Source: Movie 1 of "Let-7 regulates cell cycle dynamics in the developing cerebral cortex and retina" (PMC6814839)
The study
The authors map let-7 in the developing mouse brain and retina, and use fluorescent sensors and let-7 overexpression or knockdown in cultured cells to study how let-7 relates to the cell cycle.

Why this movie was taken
To follow let-7 activity live in single cells, without cell cycle inhibitors. The cells are HER10, an immortalised human embryonic retinoblast line, transfected with a let-7 sensor and nuclear (H2B-)mCherry. The sensor is a short-lived GFP carrying let-7 target sites: active let-7 represses it, so bright green means low let-7 activity and dim green means high activity. Red is mCherry, the transfection control; green plus red looks yellow. White/grey is SiR-DNA, which stains the DNA of all cells. Most cells are not visibly transfected. White arrows appear to mark the cell being followed. Single panel, spinning disk confocal, one frame every 7 min for about 28.8 h; clock in h:m:s. No scale bar is visible in the frames supplied.

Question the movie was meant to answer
Does let-7 sensor fluorescence change in an individual cell as it goes through the cell cycle, and if so, when and how?

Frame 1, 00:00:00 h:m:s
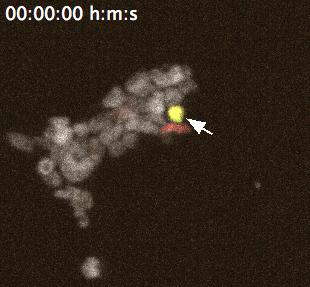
HER10 retinoblasts are immortalised, so they keep cycling, and here they grow as a crowded colony whose SiR-DNA-stained nuclei overlap, with a few cells at the edges. let-7 is a microRNA that guides Argonaute complexes to matching sites in mRNAs, blocking their translation and promoting their decay; its known targets include cyclins and other growth genes, so its activity could plausibly shift with the cycle. The sensor mRNA carries such sites, and because its GFP is short-lived, the signal should follow changes in repression within hours, with a lag for GFP maturation and turnover. H2B-mCherry is stable and marks chromatin, giving both a transfection reference and a view of division.

At the start, the arrowed cell at the colony margin has strong sensor GFP together with H2B-mCherry in one compact, round body, so let-7 activity is probably low there. The flattened nucleus beside it carries H2B-mCherry with little visible GFP, which could mean stronger let-7 repression or simply less sensor plasmid. Comparing the two cells cannot settle this; following one cell through time can. The arrowed cell's roundness might mean it is near mitosis, but no condensed chromosomes are resolved, so its cycle phase is unknown.

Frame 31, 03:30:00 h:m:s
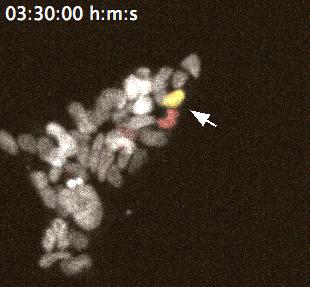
The arrowed cell stays in interphase throughout: its single nucleus settles into a smooth oval and never condenses or splits, so its initial roundness was probably not a sign of imminent mitosis. Its sensor GFP remains strong, consistent with let-7 still repressing weakly. From about 2 h, however, GFP begins to fall, and once the overlying SiR-DNA signal is subtracted it is about a fifth lower by 3:30. H2B-mCherry does not rise over the same time, so the changing balance comes from loss of GFP rather than build-up of mCherry. Slightly stronger let-7 repression could do this as the short-lived GFP turns over, although less sensor transcription would look the same; part of the signal is near saturation, so the true fall may be larger. The adjacent H2B-mCherry nucleus still shows no GFP.

The colony is cycling under these conditions. An untransfected cell at its edge goes from a ring of chromatin, probably chromosomes around a spindle seen end-on, to a dense plate by 1:03 and two separated sets by 1:38, which then decondense. The small, intensely SiR-DNA-stained bodies beside the very large nucleus persist instead, so they are more likely pyknotic fragments or micronuclei than mitotic chromosomes. SiR-DNA brightens across many nuclei, probably as dye loads.

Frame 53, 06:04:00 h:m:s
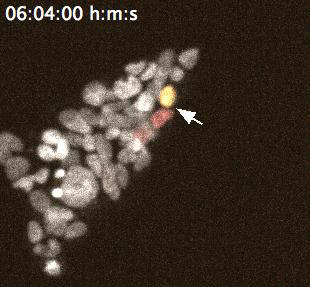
The arrowed cell remains in interphase while its sensor output keeps slipping: one smooth oval nucleus persists without condensing, and by 6:04 sensor GFP is down to roughly 60% of its starting level. This extends the drift noted earlier, so it is not flicker. H2B-mCherry stays level in this cell and in the adjacent H2B-mCherry nucleus, so mCherry accumulation does not explain the change. let-7 repression may be strengthening as existing GFP is degraded; a fall in sensor transcription would look the same. Without a cycle marker, a phase such as G1 or S cannot be assigned.

That neighbour and a fainter H2B-mCherry cell deeper in the colony still show no clear GFP. Their nuclei bend and elongate, probably squeezed as cells crawl past one another. Near the fainter cell, an untransfected cell divides: its clumped chromatin at 4:12 forms a compact plate by 4:26–4:33, two masses are well apart by 4:47, one staying near the fainter cell and the other moving deeper into the colony, and the farther one is dim by 5:15. The bright bodies near the giant nucleus separate but stay condensed.

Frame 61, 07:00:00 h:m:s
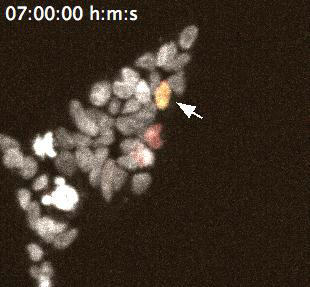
Two abnormal, untransfected cells condense their chromatin, most likely as they enter mitosis. The multilobed nucleus loses its lobes and becomes clumped by 6:25, then forms a star-like ring with a clear centre by 6:32, suggesting chromosomes gathered around a spindle, perhaps a multipolar one. It compacts further by 7:00. The giant nucleus still looks like interphase at 6:46, but is a shrunken, coarse ring at 6:53 and a dense mass at 7:00. Such an abrupt change, within one 7-min interval, fits nuclear envelope breakdown and chromosome gathering in a probably polyploid cell. Apoptotic collapse remains possible until chromosomes separate. The small bright bodies beside it were condensed beforehand and stay with it, so they could be micronuclei of that cell rather than fragments of a dead neighbour.

The arrowed cell remains in interphase while its sensor GFP slips further, to a little under half its starting level, with H2B-mCherry unchanged. Continued strengthening of let-7 repression could explain this, as could reduced sensor transcription. Its nucleus elongates as the adjacent H2B-mCherry cell moves away, probably reflecting changing contacts rather than cycle stage.

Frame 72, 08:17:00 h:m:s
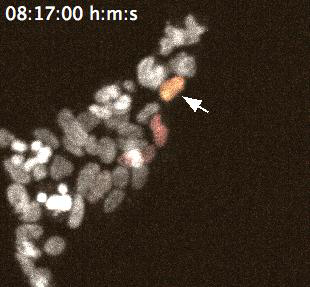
The multilobed cell completes a multipolar anaphase. Its chromatin stays a branched mass through 7:35, then splits at 7:42 and shows at least four groups by 8:03, confirming the multipolar spindle suspected earlier. Such a split probably distributes chromosomes unequally, and the groups are still separate at 8:17. The giant cell has not segregated its chromosomes. Its mass opens into a coarse ring at 7:21–7:35, then reorganises into a dense bar with small bodies beside it, resembling a crowded metaphase plate more than apoptotic collapse. The bodies could be unaligned chromosomes or micronuclei, and unattached kinetochores could be holding the spindle checkpoint on.

An untransfected cell near the arrowed one shows the normal, faster course: clumped chromatin at 7:14, a plate at 7:21, two sets by 7:56, then dimmer, separated daughters at 8:17.

The arrowed cell bends and turns but stays in interphase, with no condensation. Its sensor GFP falls to about a third of its starting level while H2B-mCherry does not rise, so the decline is a real loss of GFP and is occurring without mitosis. Strengthening let-7 repression fits; the movie has no sensor lacking let-7 sites to exclude a general fall in its expression.

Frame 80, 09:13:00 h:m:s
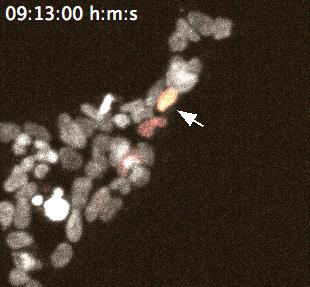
The arrowed cell remains in interphase, and its sensor output changes little. Between 8:24 and 8:38 its nucleus shortens and looks brighter and paler, staying so at 9:13, but this comes from more SiR-DNA signal over the nucleus, as it compacts and a crowding neighbour overlaps it; sensor GFP itself holds at about a third of its starting level. There is therefore no sign that let-7 repression eases, only that the decline is slow here. No condensed chromosomes appear, so the compaction is not evidence of mitosis.

The multipolar division ends with nuclear reassembly: its chromatin groups round up and dim into at least four interphase-like nuclei. Whether each lies in a separate cell is unresolved without membranes.

The giant cell's chromatin is a dense disc by 8:38, perhaps a plate tilted face-on, still unsegregated over two hours after condensing. Its mitotic delay fits prolonged checkpoint signalling, though death remains possible. At the colony's edge, another untransfected cell gathers its chromosomes into a ring by 8:31 and a sharp metaphase plate by 8:45; the plate swings round by 9:13, probably as the spindle rotates, without anaphase.

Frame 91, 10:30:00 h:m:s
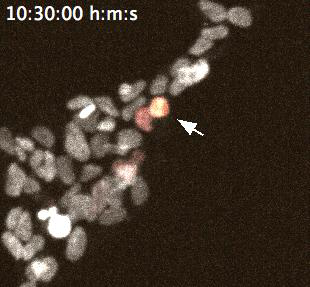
The arrowed cell is still in interphase, and its sensor GFP falls again, to about a quarter of its starting level by 10:30. Its nucleus rounds up from an oval by about 9:48 without condensing, and its colour balance moves toward H2B-mCherry by 10:16–10:30, most clearly at its margin. H2B-mCherry itself does not increase, so this is continued decay of short-lived GFP, as strengthening let-7 repression would produce. The adjacent H2B-mCherry cell has moved back against it, so crowding may explain the rounding, although pre-mitotic rounding is possible.

The untransfected cell at the colony edge keeps its metaphase plate, which turns slowly, nearly two hours after it formed. Its neighbour divided within about an hour, so this cell is probably held by the spindle checkpoint. The giant cell's chromatin also remains condensed and unsegregated after more than three hours. Its outline narrows and rounds again, perhaps as a plate tilts; death is not excluded.

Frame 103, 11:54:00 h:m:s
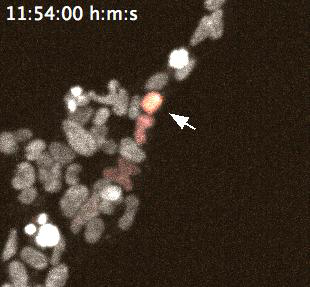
The arrowed cell is still in interphase, and its sensor GFP slips slightly further, to about a fifth of its starting level by 11:54, with no rise in H2B-mCherry. Its nucleus stretches at 10:58–11:12 and shortens again without condensing, so the rounding at 10:30 was not mitotic entry. The decline is now slow, as expected if GFP synthesis is settling at a low level; let-7 repression may still be strengthening. The adjacent H2B-mCherry nucleus narrows and bends, probably as it squeezes between cells, and still shows no clear GFP.

In the strand of cells beyond it, a large, lobed, brightly stained untransfected nucleus condenses to a dense body by 10:37–10:44 and stays unsegregated for over an hour. Its spiky outline at 11:19–11:40 suggests chromosome arms, so mitotic arrest in a probably polyploid cell fits best. The delayed cell at the colony edge loses its sharp plate by 10:58, leaving a broader mass, perhaps a tilted plate. Two compact bodies there from 11:47 fit a late anaphase, though fragmentation is possible. The giant cell's chromatin remains unsegregated almost five hours after condensing, now a smooth ball; prolonged mitotic arrest fits, and nothing seen yet separates it from mitotic death.

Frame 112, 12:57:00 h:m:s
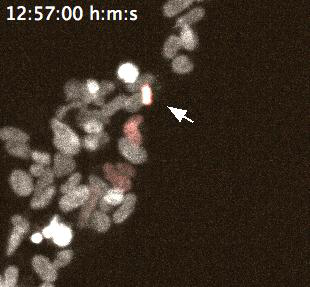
The arrowed cell enters mitosis, giving its sensor record a cycle landmark. Its nucleus is mottled at 12:22, clumped chromatin at 12:29–12:36 fits prometaphase, and a metaphase plate at 12:43–12:50 turns by 12:57, probably with the spindle. Sensor GFP had already fallen to about a fifth of its starting level at 12:22, before condensation, so most of the loss preceded division and is not caused by it. The fall occupied roughly the last ten hours of interphase, long enough that it probably covers S phase as well as G2. Its half-time, about five hours, is slower than the roughly 2 h half-life of destabilised GFP in other mammalian cells (PMC5626736), so synthesis probably declined progressively rather than stopping. That fits let-7 repression strengthening ahead of mitosis. The plate itself cannot report let-7: condensed SiR-DNA saturates it, and nuclear envelope breakdown spreads any remaining GFP into the cytoplasm, dimming it without any change in let-7.

The colony-edge cell's two compact bodies give way to dim, interphase-like chromatin by 12:08, favouring a late but completed division over fragmentation. The dense body in the strand stays unsegregated after two hours, so it is arrested or dying. The giant cell's smooth ball becomes irregular by 12:57, abutting a small body.

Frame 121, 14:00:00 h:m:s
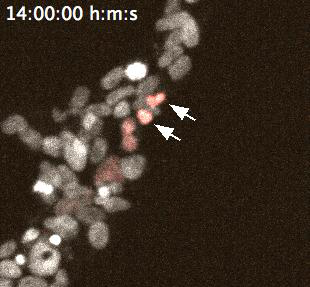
The arrowed cell completes a normal bipolar division. Its metaphase plate persists through 13:25, two chromatid sets have separated by 13:32, and they move apart and become less condensed by 14:00, about an hour and a half after condensation began. The daughters' H2B-mCherry is now easily seen, but neither nucleus nor surroundings show clear sensor GFP. Little functional sensor probably remains, consistent with strong let-7 repression through mitosis into early G1. However, dilution at nuclear breakdown, mitotic slowing of translation and incomplete nuclear re-import could contribute; recovery or continued absence in G1 will help separate these.

The giant cell's chromatin loosens by 13:18 and forms one ring-shaped, interphase-like nucleus by 13:32, so it survives more than six hours of arrest. It has probably slipped out of mitosis without segregating chromosomes. The small bodies stay condensed. Another untransfected cell rounds its chromatin into a ring by 13:46, then a dense mass, probably entering mitosis. The strand's dense body remains unsegregated after three hours.

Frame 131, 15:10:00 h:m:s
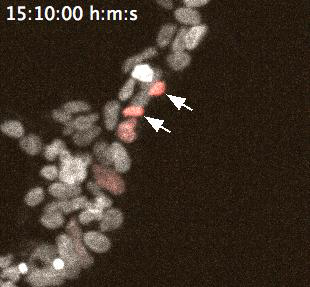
The arrowed cell's daughters return to interphase, apparently entering G1 with little functional sensor. Their compact chromatin loosens after 14:14 into two smooth nuclei that keep strong H2B-mCherry, yet GFP stays at the level of untransfected nuclei at 15:10, more than an hour and a half after separation was first seen. Dilution at nuclear envelope breakdown and incomplete re-import now explain this less well, since re-formed nuclei should have regained any surviving GFP. Persistent let-7 repression fits, but new GFP still needs translation and maturation, and transfected plasmid may be lost or silenced after division while stable H2B-mCherry is inherited. The lower daughter flattens against the neighbouring H2B-mCherry cell, probably under crowding.

The untransfected cell suspected of entering mitosis confirms it with a sharp plate by 14:07, then two separate dense masses at 14:28 that dim within about a quarter of an hour, consistent with a normal division. The strand's dense body stays unsegregated after more than four hours, fitting prolonged arrest or death.

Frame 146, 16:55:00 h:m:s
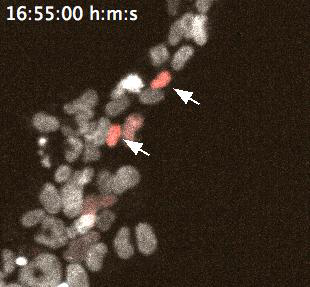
The arrowed cell's two daughters stay in interphase and have still not restored sensor output. Each keeps one smooth nucleus with strong, steady H2B-mCherry and no clear GFP at 16:55, nearly three and a half hours after their chromatids separated. A brief post-mitotic lag in translation and GFP maturation now explains this less well. Because both daughters stay dim, chance plasmid loss from just one is not enough either. Sustained let-7 repression in probable G1 fits, but plasmid silencing or loss in both daughters remains possible, since inherited H2B-mCherry can persist without new expression. The lower daughter turns and slips past the adjacent H2B-mCherry cell, probably through crawling and crowding.

At the colony's inner edge, an untransfected cell's elongated nucleus, still intact at 16:34, thins into a beaded thread at 16:41 and a chain of small, SiR-DNA-bright bodies by 16:55, most likely apoptotic fragmentation. The strand's dense body remains unsegregated after six hours but does not fragment in this way, so prolonged mitotic arrest remains at least as likely as death. The giant cell keeps its ring-shaped interphase nucleus, supporting mitotic slippage.

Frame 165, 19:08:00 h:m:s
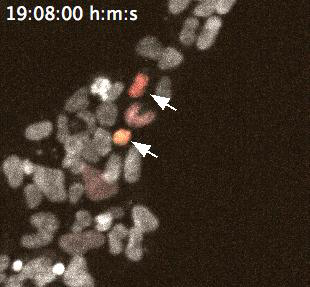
The arrowed cell's daughters now diverge: the lower one restores sensor output while its sister does not. Its nucleus first gains GFP at about 17:37, roughly four hours after the chromatids separated, and the gain strengthens to 19:08. Overlap with the neighbouring H2B-mCherry cell cannot explain this, because that cell has no GFP and the shift persists once they separate. The daughter therefore still carries a working sensor, so plasmid loss or silencing cannot account for its dim early phase. H2B-mCherry stays level as GFP climbs, so nuclear rounding is not simply concentrating both proteins. Easing let-7 repression as G1 advances fits, but slow re-expression after mitosis remains possible. The sister may keep stronger let-7 repression, lag in the cycle or have inherited less plasmid.

The apoptotic cell's bright fragments come to lie against a neighbouring nucleus and dim, leaving faint specks, perhaps through engulfment by that neighbour. The strand's dense body becomes lobed, mottled and gradually less bright from about 17 h without segregating, after more than eight hours. Loosening chromatin fits slippage back to an interphase state, though a slowly dying cell is not excluded.

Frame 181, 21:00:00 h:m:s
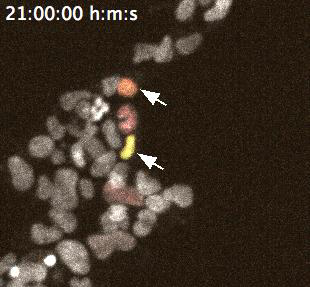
Both daughters are now restoring sensor output, so the low-GFP state that followed mitosis is reversible. The lower daughter moves from a mixed signal at 19:08 to strong GFP alongside H2B-mCherry by 20:25, and keeps rising to 21:00. Its nucleus narrows and bends as this happens, so the earlier rounding does not explain the rise. Its sister starts the same shift around 19:43 to 20:04, roughly two hours behind, and is clearly further along by 21:00. The sister therefore kept a working sensor, which rules out complete plasmid loss.

The staggered start in two cells of one field argues against an imaging change, and H2B-mCherry stays level in both. Repression by let-7 is probably easing as the daughters advance through interphase, perhaps late G1 or S, though no marker fixes the phase. Gradual GFP re-accumulation under constant let-7 remains possible; the lag could reflect unequal plasmid inheritance or different cycle timing.

The strand's dense body keeps loosening into coarse, dimmer clumps without segregating, about ten hours after it condensed, which fits a slow exit from mitosis at least as well as death.

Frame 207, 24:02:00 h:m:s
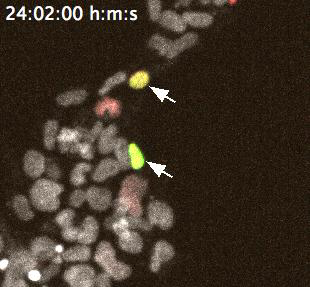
Both daughters keep rebuilding sensor output during interphase, and the lower one now has high GFP relative to H2B-mCherry, so let-7 repression is probably weak there. Its GFP climbs until about 22:00 and then levels off, staying high to 24:02, more than ten hours after the chromatids separated; the display is close to its ceiling, so a slower further rise could be hidden. Its sister climbs steadily and reaches by 23:34–24:02 roughly the level the lower daughter had at 20:25–21:00, so it follows the same course about three hours later. H2B-mCherry stays nearly constant in both, so the change is new GFP and not thinning of inherited mCherry. Waning let-7 activity in late G1 or S fits and mirrors the mother's pre-mitotic decline, but the phase is unmarked, and accumulation of GFP under constant repression could contribute. The H2B-mCherry cell between them still has no clear GFP.

The strand's clumped chromatin parts into several bodies around 21:50–22:20, opens into a ragged ring by 22:52, then dims into a lobed, patchy cluster like an interphase nucleus. Slippage into a multilobed or multi-micronucleated interphase is now more likely than death.

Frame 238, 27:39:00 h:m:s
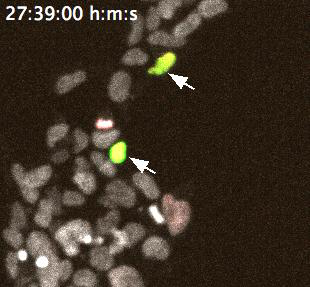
The slower daughter catches up with its sister, so both now appear to be in a high-sensor, probably low-let-7 stretch of interphase, about 14 hours after their chromatids separated. Its GFP climbs quickly to about 24:30 and then more slowly to 27:39, while its nucleus stretches and tapers. The faster daughter stays high without a clear decline; saturation could mask small changes. Neither condenses, so the pre-mitotic decline seen in their mother remains untested here.

The H2B-mCherry cell between them enters mitosis: its lobed nucleus, still open at 24:44, is condensed by 24:51, stays clumped past 26:29, and aligns into a sharp plate by about 27:18. Taking two and a half hours to align probably keeps the spindle checkpoint active. Having shown no GFP for over a day, this cell may simply lack working sensor, so it says nothing about let-7.

The colony still cycles around it. A large untransfected nucleus near the giant cell condenses at 24:30, forms a plate with stray chromosomes by 24:37 and separates two sets at 25:40, a normal division in about 70 min. Another untransfected cell beside the fainter H2B-mCherry nucleus clumps at 26:43 and forms a metaphase plate by 26:57.

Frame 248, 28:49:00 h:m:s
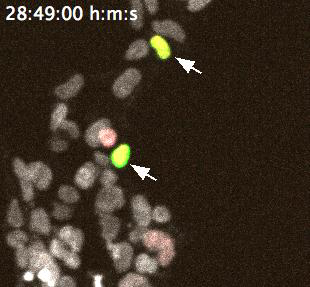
Both arrowed daughters end the movie in interphase with high sensor output, so let-7 repression is probably still weak about 15 hours after division. The slower daughter's nucleus loses its tail by 28:00 and then curves, probably as the cell migrates, but neither daughter's GFP shifts clearly. With no second mitosis, the mother's pre-mitotic GFP decline is not repeated. This lineage therefore shows high GFP that falls before mitosis, little after it and recovery in interphase, consistent with let-7 repression peaking around mitosis and early G1. Slow GFP turnover, re-accumulation and signal saturation leave the timing uncertain.

The unarrowed H2B-mCherry cell keeps its plate until at least 28:07. The chromatin then broadens at 28:14 and becomes a ring by 28:21, about as wide as the plate was long, with no second set visible. This is most simply the same metaphase chromosomes turned end-on as the spindle tilts. The ring's centre fills and its SiR-DNA signal fades somewhat by 28:49, so mitotic slippage, or a telophase daughter whose sister lies out of focus, remains possible. The untransfected metaphase cell divides quickly: two sets separate by 27:53 and round into interphase-like nuclei by 28:28.

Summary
Let-7 guides Argonaute to matching sites in mRNAs and represses them. The sensor's short-lived GFP therefore falls when let-7 is active and rebuilds when it is not, while stable H2B-mCherry persists. In the arrowed HER10 cell, sensor GFP was high at 00:00 and fell to about a fifth by 12:22, still in interphase, while mCherry did not rise. Chromatin condensed by 12:29, formed a plate by 12:43–12:50 and separated by 13:32. Both daughters then kept mCherry with no clear GFP for about four hours. The lower daughter began recovering at about 17:37 and its sister at about 19:43–20:04. Both had high GFP by 27:39 and stayed high to 28:49 without dividing again. This fits let-7 repression that strengthens before mitosis, persists into early G1 and then eases. Around them the crowded colony kept cycling, with normal divisions, a multipolar anaphase, probable mitotic slippage in two cells and an apparent apoptosis.

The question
Largely yes, within one lineage. Sensor GFP was high at 00:00, about a third of that at 08:17, a fifth at 12:22, not detectable after division (14:00–16:55), recovering unequally at 19:08 and high in both daughters at 28:49. Level mCherry shows that GFP itself was lost and regained, and recovery rules out plasmid loss. Because most of the fall preceded condensation, dilution at envelope breakdown (the plate at 12:57 cannot report let-7) is at most the last step. The decline spanned about ten hours, so probably S and G2: in the authors' companion movies that look like FUCCI recordings, followed cells took about 10–20 h from the switch of marker to mitosis. The likely reading is that let-7 activity is highest from around mitosis into early G1 and lowest later in interphase. A second lineage in Movie 2 agrees in part: GFP fell by about a third before mitosis, spread into the cytoplasm there, and stayed low in the daughters for most of the remaining 15 h. Other cells in that movie gained GFP, so bleaching is an unlikely cause. Still, no sensor lacking let-7 sites is shown, no phase marker is present here, and cap-dependent translation is inhibited by roughly 60–80% at G2/M (PMC3048474), so a general fall in sensor expression is not excluded. Saturation hides how high the peaks go.

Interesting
First, the sisters recover GFP two to three hours apart (19:08 shows the split), while their mCherry stays level. They may inherit unequal let-7, Argonaute or plasmid, or traverse G1 at different speeds. The lag is clear in this pair; its cause is not. Many sister pairs with a FUCCI marker and a mutant-site sensor would separate these.

Second, the giant cell stays condensed from about 07:00 to 13:18, then forms one nucleus by 13:32; a lobed cell in the strand condenses at 10:37, stays dense for over six hours and then loosens without segregating; and another splits into several chromatin groups from 07:42. Polyploidy and extra centrosomes may be feeding instability in this line. Slippage is probable and multipolarity fairly certain. Centrin and tubulin imaging, cyclin B1 reporters and karyotyping would test this.

Third, several cells stall in mitosis, including the unarrowed H2B-mCherry cell (condensed by 24:51, plate only by 27:18 and until at least 28:07), while neighbours divide within about 70 min. SiR-DNA can trigger DNA damage responses and G2 arrest (PMC5962532) and, under light, anaphase bridges, yet chromosomes still aligned on time in that study (PMC10509460). Slow alignment here may therefore owe more to aneuploidy. This is a guess; mitotic timing with less light and no dye would test it.

